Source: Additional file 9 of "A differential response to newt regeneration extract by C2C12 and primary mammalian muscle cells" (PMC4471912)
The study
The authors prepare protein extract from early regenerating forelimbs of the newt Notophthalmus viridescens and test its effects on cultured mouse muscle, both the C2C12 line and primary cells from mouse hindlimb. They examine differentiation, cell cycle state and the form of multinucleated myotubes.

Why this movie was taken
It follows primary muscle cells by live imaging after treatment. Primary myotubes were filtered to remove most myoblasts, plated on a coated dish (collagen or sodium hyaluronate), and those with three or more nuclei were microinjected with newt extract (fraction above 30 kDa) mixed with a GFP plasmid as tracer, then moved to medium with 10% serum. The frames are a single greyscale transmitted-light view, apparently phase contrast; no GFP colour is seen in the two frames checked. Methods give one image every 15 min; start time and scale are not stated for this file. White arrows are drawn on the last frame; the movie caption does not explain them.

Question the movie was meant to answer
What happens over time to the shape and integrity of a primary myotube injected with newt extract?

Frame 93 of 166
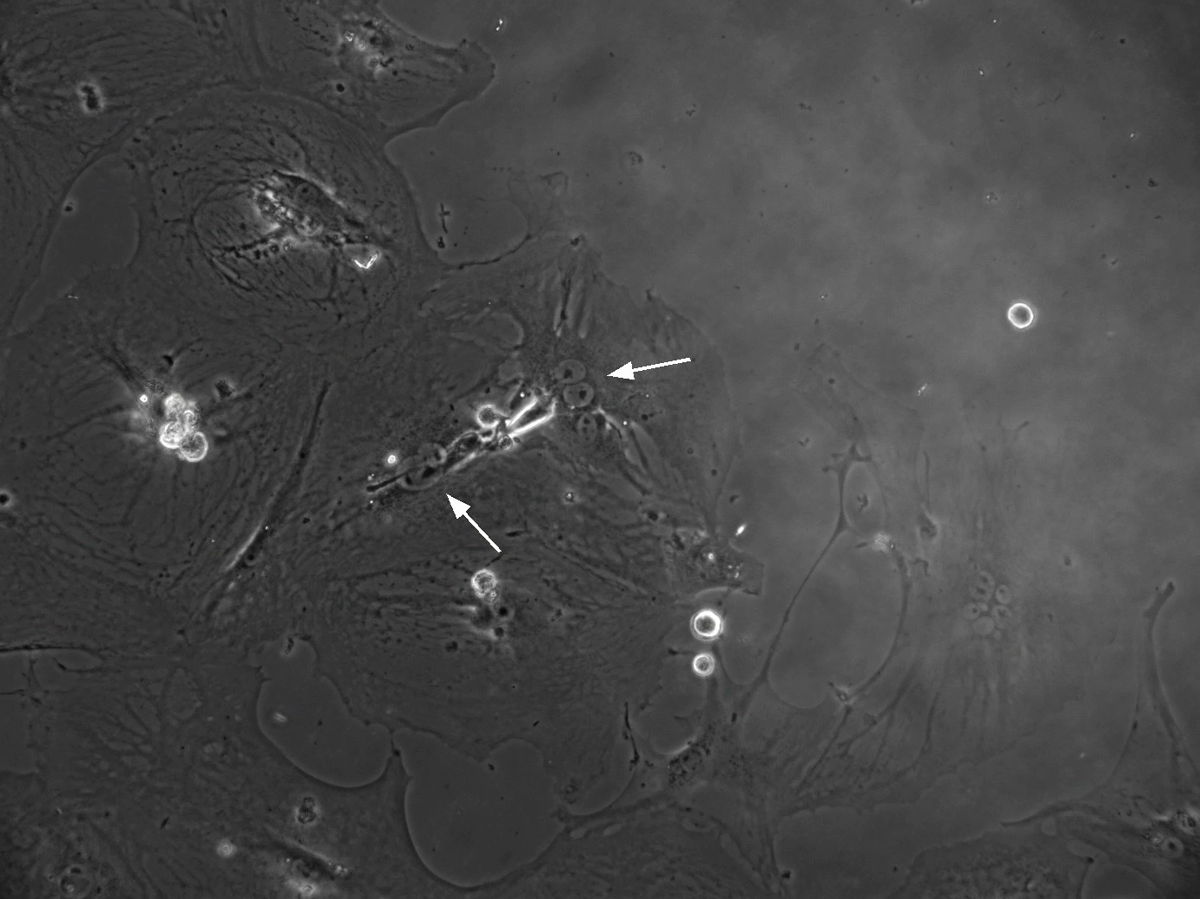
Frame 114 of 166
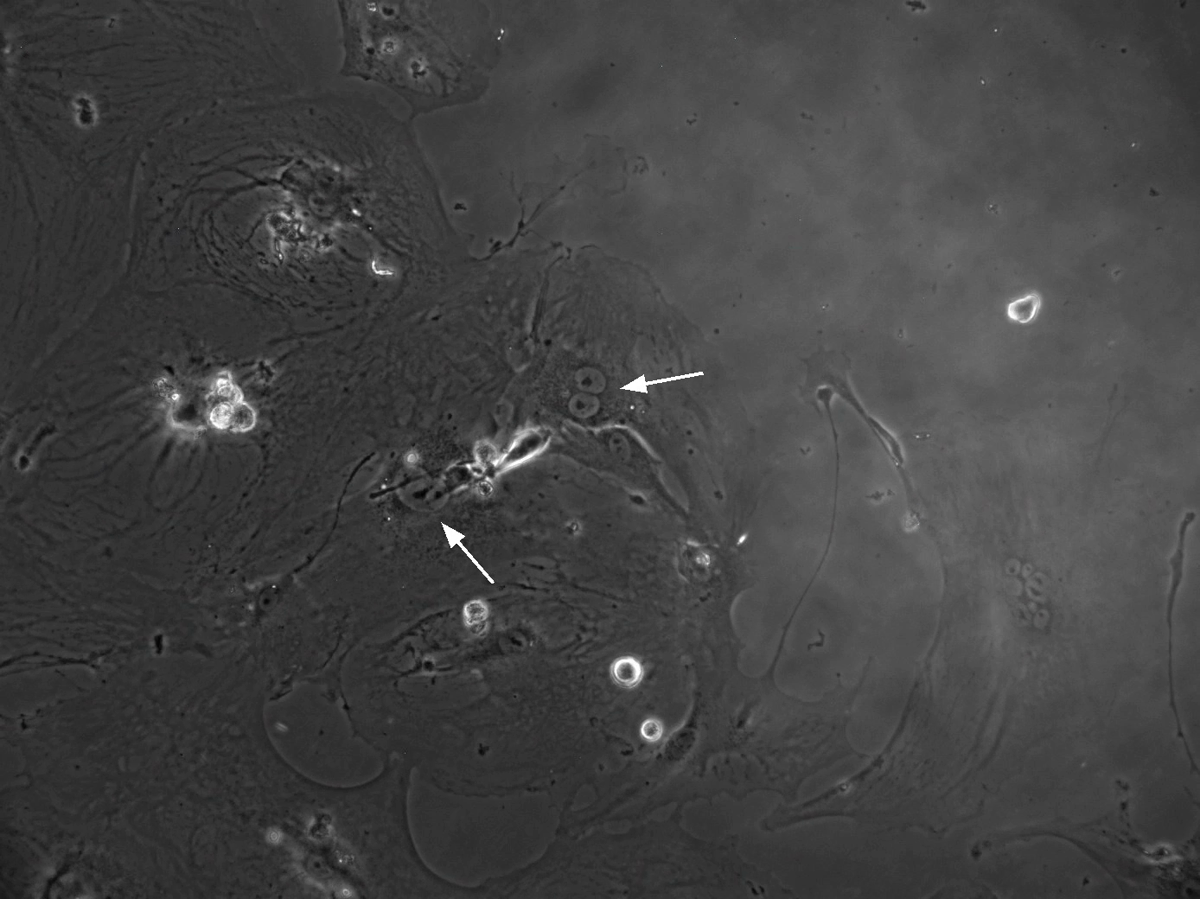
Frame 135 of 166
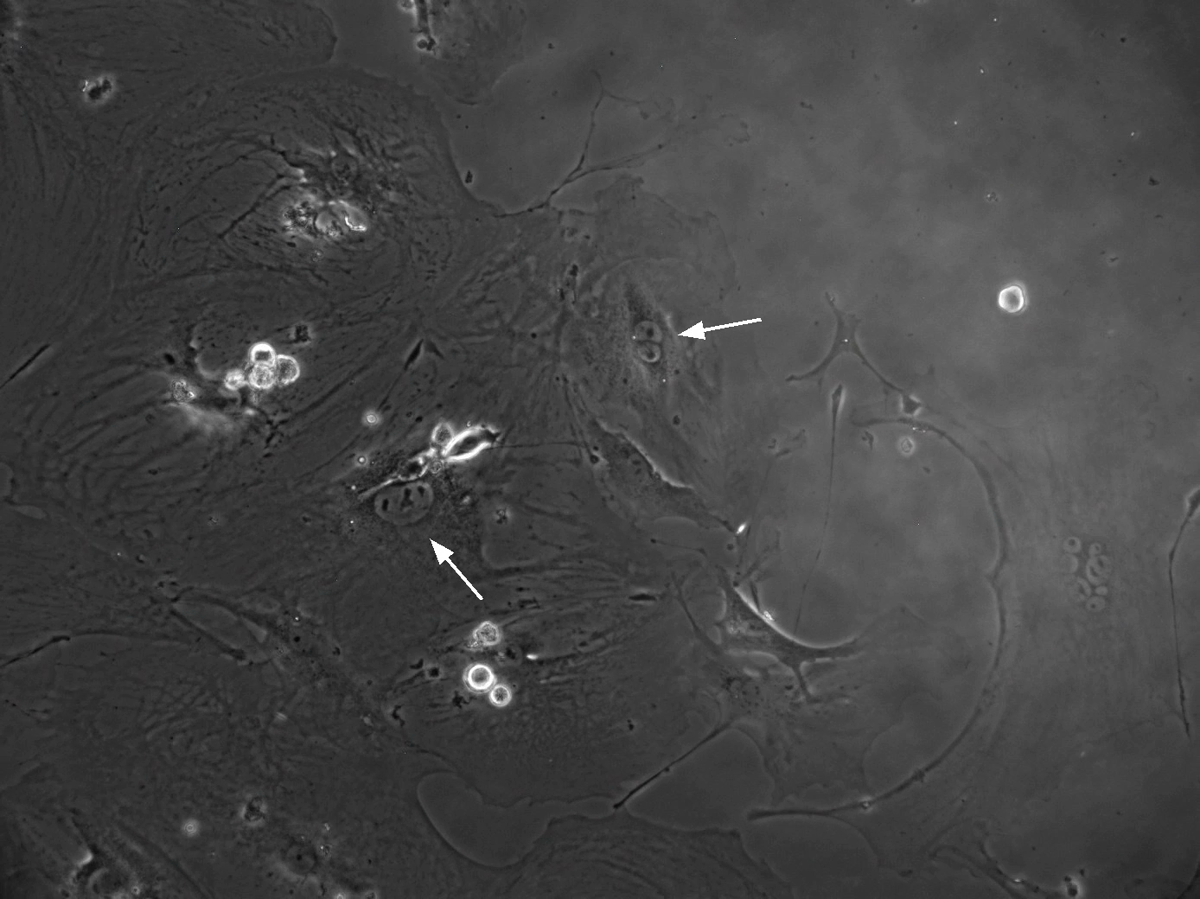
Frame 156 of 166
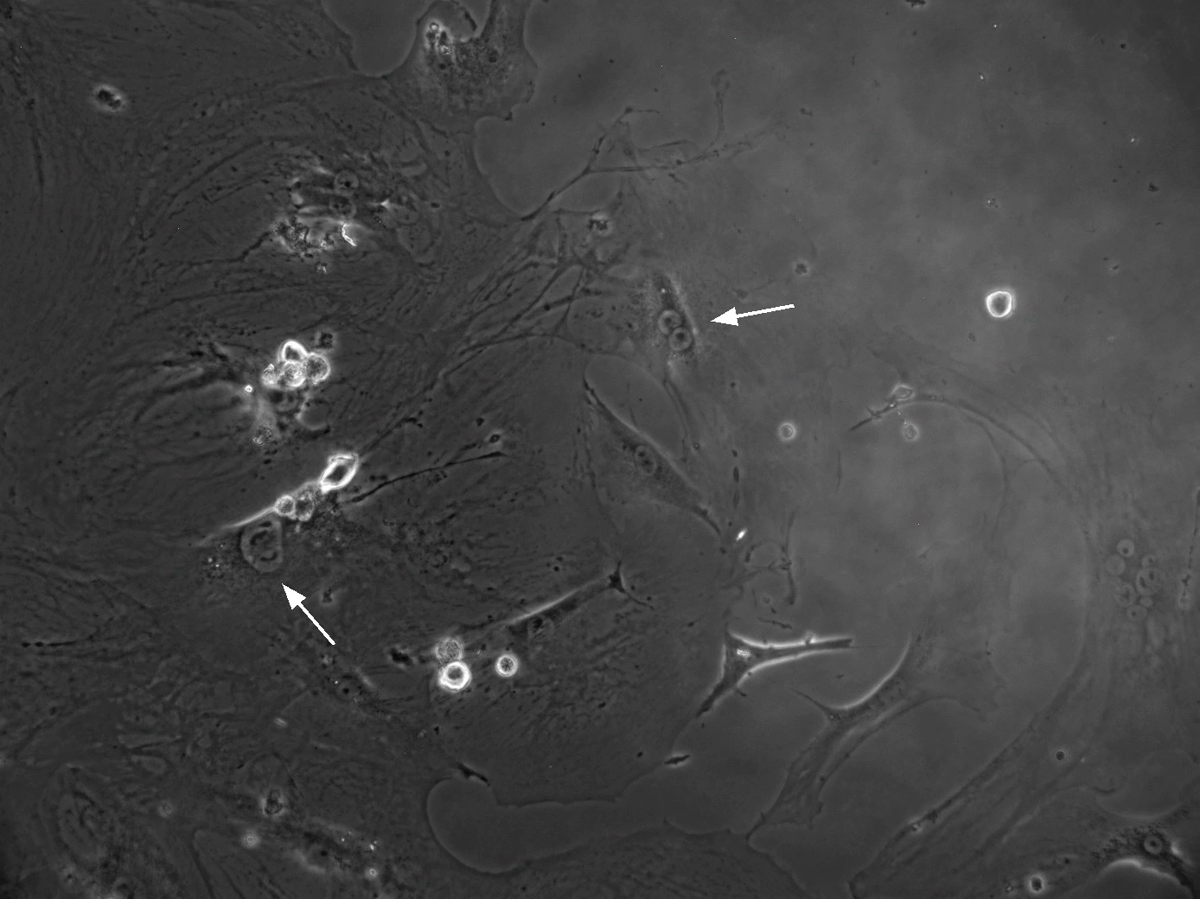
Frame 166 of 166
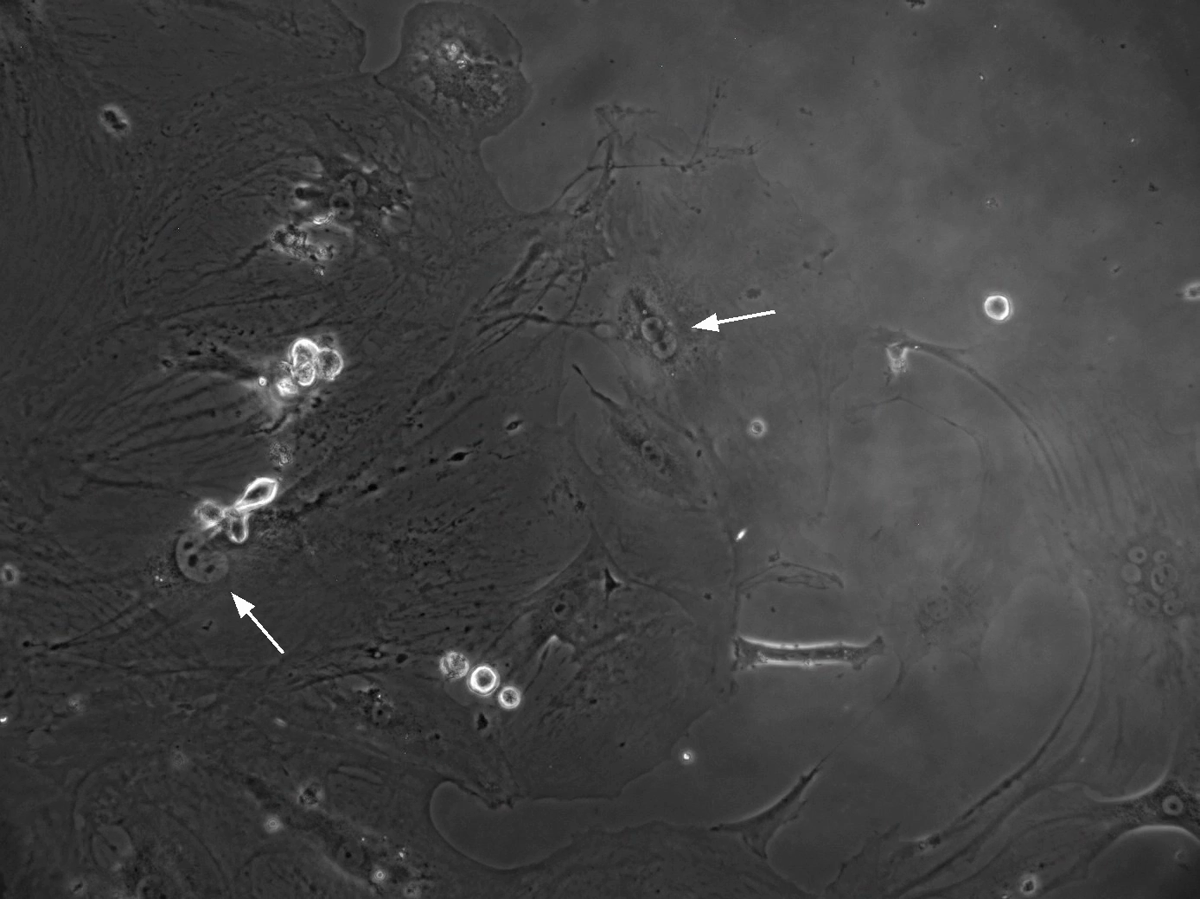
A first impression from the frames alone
Two nuclear groups of one initially compact body end far apart in living territories, with no rounding or mitotic figure. Seen: a compact refractile body spreads into one sheet, and its arrowed nuclear groups later move far apart. Most of the movement comes after frame 114, and outlines and nucleoli are retained. The pieces stay spread and adherent. Established: mammalian myotubes are normally stable, while salamander fibres can fragment. Inference: slow traction may pull a syncytium into viable nucleated pieces, with one piece still binucleate. Separation of cells that were overlapped or clumped from the start fits as well, because refractile material hides the strip where the split would occur.

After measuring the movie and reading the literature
Injected muscle clump separates into distant nuclear groups
In one filmed clump of injected mouse muscle, two groups of nuclei drift far apart with no visible division, as the authors themselves report, but the film cannot tell whether one fused cell broke up or several overlapping cells walked away from each other.

What decides the interpretation cannot be tested here: there is no membrane or retained tracer, no GFP after the first time point and no control-injected film. The case is one clump in one movie.

The first reader's description holds. A compact refractile body spreads into one sheet, and two groups of nuclei inside it end far apart. Their centres are 35 px apart at frame 24, 192 at 114 and 505 at 166, so about two thirds of the separation follows frame 114 (manual; automatic tracking slipped but agrees in direction). Drift is shared and cannot explain it. Viewing every frame from 38, the upper pair is two nuclei with nucleoli in 129 of 129, and the lower group keeps outline and nucleoli in 53 of 53 from frame 114. Before frame 38 the body is too refractile to judge.

One detail needs correcting. The lower 'large nucleus' is first two or three profiles, then a large and a small one overlapping, then one outline 3-4.5 times the area of an upper nucleus. Overlap, lobing or fusion could each do this.

A syncytium pulled into viable pieces is not demonstrated. Internal edges and a separate flap appear by frames 4-33, before the paper's first sign of fragmentation, a spindle cell leaves from between the groups, and refractile bodies hide any split. Against this, early GFP fills most of the body, the early outline is continuous, nuclear profiles are at first of similar size, and the paper reports no fragmentation in control-injected myotubes. I put overlapping cells at about 55% and real fragmentation at about 38%.

The slow separation repeats in 0 of 1 other movies. There, one C2C12 cell with about four nuclei is flat at frame 49, rounded at 50, shows a plate-like structure at 51-52 and two facing plates at 53-54, then respreads as two cells. This looks like division, without a DNA stain. It is a single event, and Fig. 8 shows another C2C12 myotube parting without an evident plate, so no general contrast between the cell types follows.

The source paper reports the main finding in text and in Additional file 8, and concedes that a third cell may have lain above the myotube. Nearest elsewhere are viable multinucleate fragments of salamander fibres and Barx2-induced cleavage of injected primary mouse myotubes. The finding is real, already reported and mechanistically open. A retained dextran followed through the separation, with blind-scored controls, would decide it.

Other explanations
(a) True fragmentation of one syncytium by traction (the authors' reading), about 38%. For: myotubes with three or more nuclei were chosen for injection, GFP covers most of the body, one outline at f3-24, and the stated negative control. Fig. 8 shows a C2C12 myotube parting without an evident plate. Against: no thinning neck or closing strip is visible, the gap lies under refractile bodies, early internal edges exist, n is 1, and no control count is given in the passages read. The case where only the third cell is foreign is included here.
(b) Mitosis of the clump, about 2%. No plate in 129 of 129 upper-group and 53 of 53 late lower-group frames. Panel times do not fit a constant frame interval (97 h 55 to 112 h 35 spans about 14 frames, 112 h 35 to 116 h 26 about 30, matched by eye), so time gaps are possible, but the unchanged upper pair makes a missed division unlikely.
(c) Nuclei moving inside one still-continuous sheet, about 5%. Borders are often invisible in the confluent sheet, so complete separation at 121 h is not demonstrated; clear edges between the groups appear at f151-166.
(d) Drift or splice artefact, about 0: shared drift, opposite motions.

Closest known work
Nearest: PMC4471912 (source, opened), same cell and same claim. What is left is description only: binucleate upper piece, changing lower nuclear outline, late timing, frame-by-frame absence of a plate.
PMC509293 (opened in passages): dissociated larval salamander fibres break into viable adherent bi- and trinucleate fragments without division, with a Texas-red dextran tracer; abstract cites about 5% cellularisation and viable fragmentation in mouse myotubes expressing Msx1. Same: viable multinucleate pieces. Differs: salamander, tracer used.
PMC2904708 (opened in passages): immature primary mouse myotubes injected with Barx2 cDNA plus dextran cleave; progeny can take up BrdU. Same: single-cell injection, cleavage. Differs: gene, tracer, proliferation.
PMC13612385 (opened in passages): cites myoseverin splitting mammalian myotubes into mononucleate, non-proliferating cells. Differs: drug.
PMC4765497, PMC3250496 (abstracts in search results only): newt muscle fragmentation by a cell-death programme; reversal of mouse myotube differentiation by lower myogenin.

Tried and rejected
Template tracking of both groups slipped, so manual positions were used. A cell rounding at lower left (f61-65) was tried as an in-field division control, but it turns granular without dividing and looks like death; so the only positive control for seeing a division is the other movie. Fusion of the lower nuclei was considered, but overlapping or folded lobes fit as well: outlines overlap, part again and re-indent. No speeds per hour are given because panel times do not fit a constant frame interval. A general split 'primary cells separate, C2C12 cells divide' was rejected because of Fig. 8. A search for division of multinucleate myogenic cells gave nothing close.

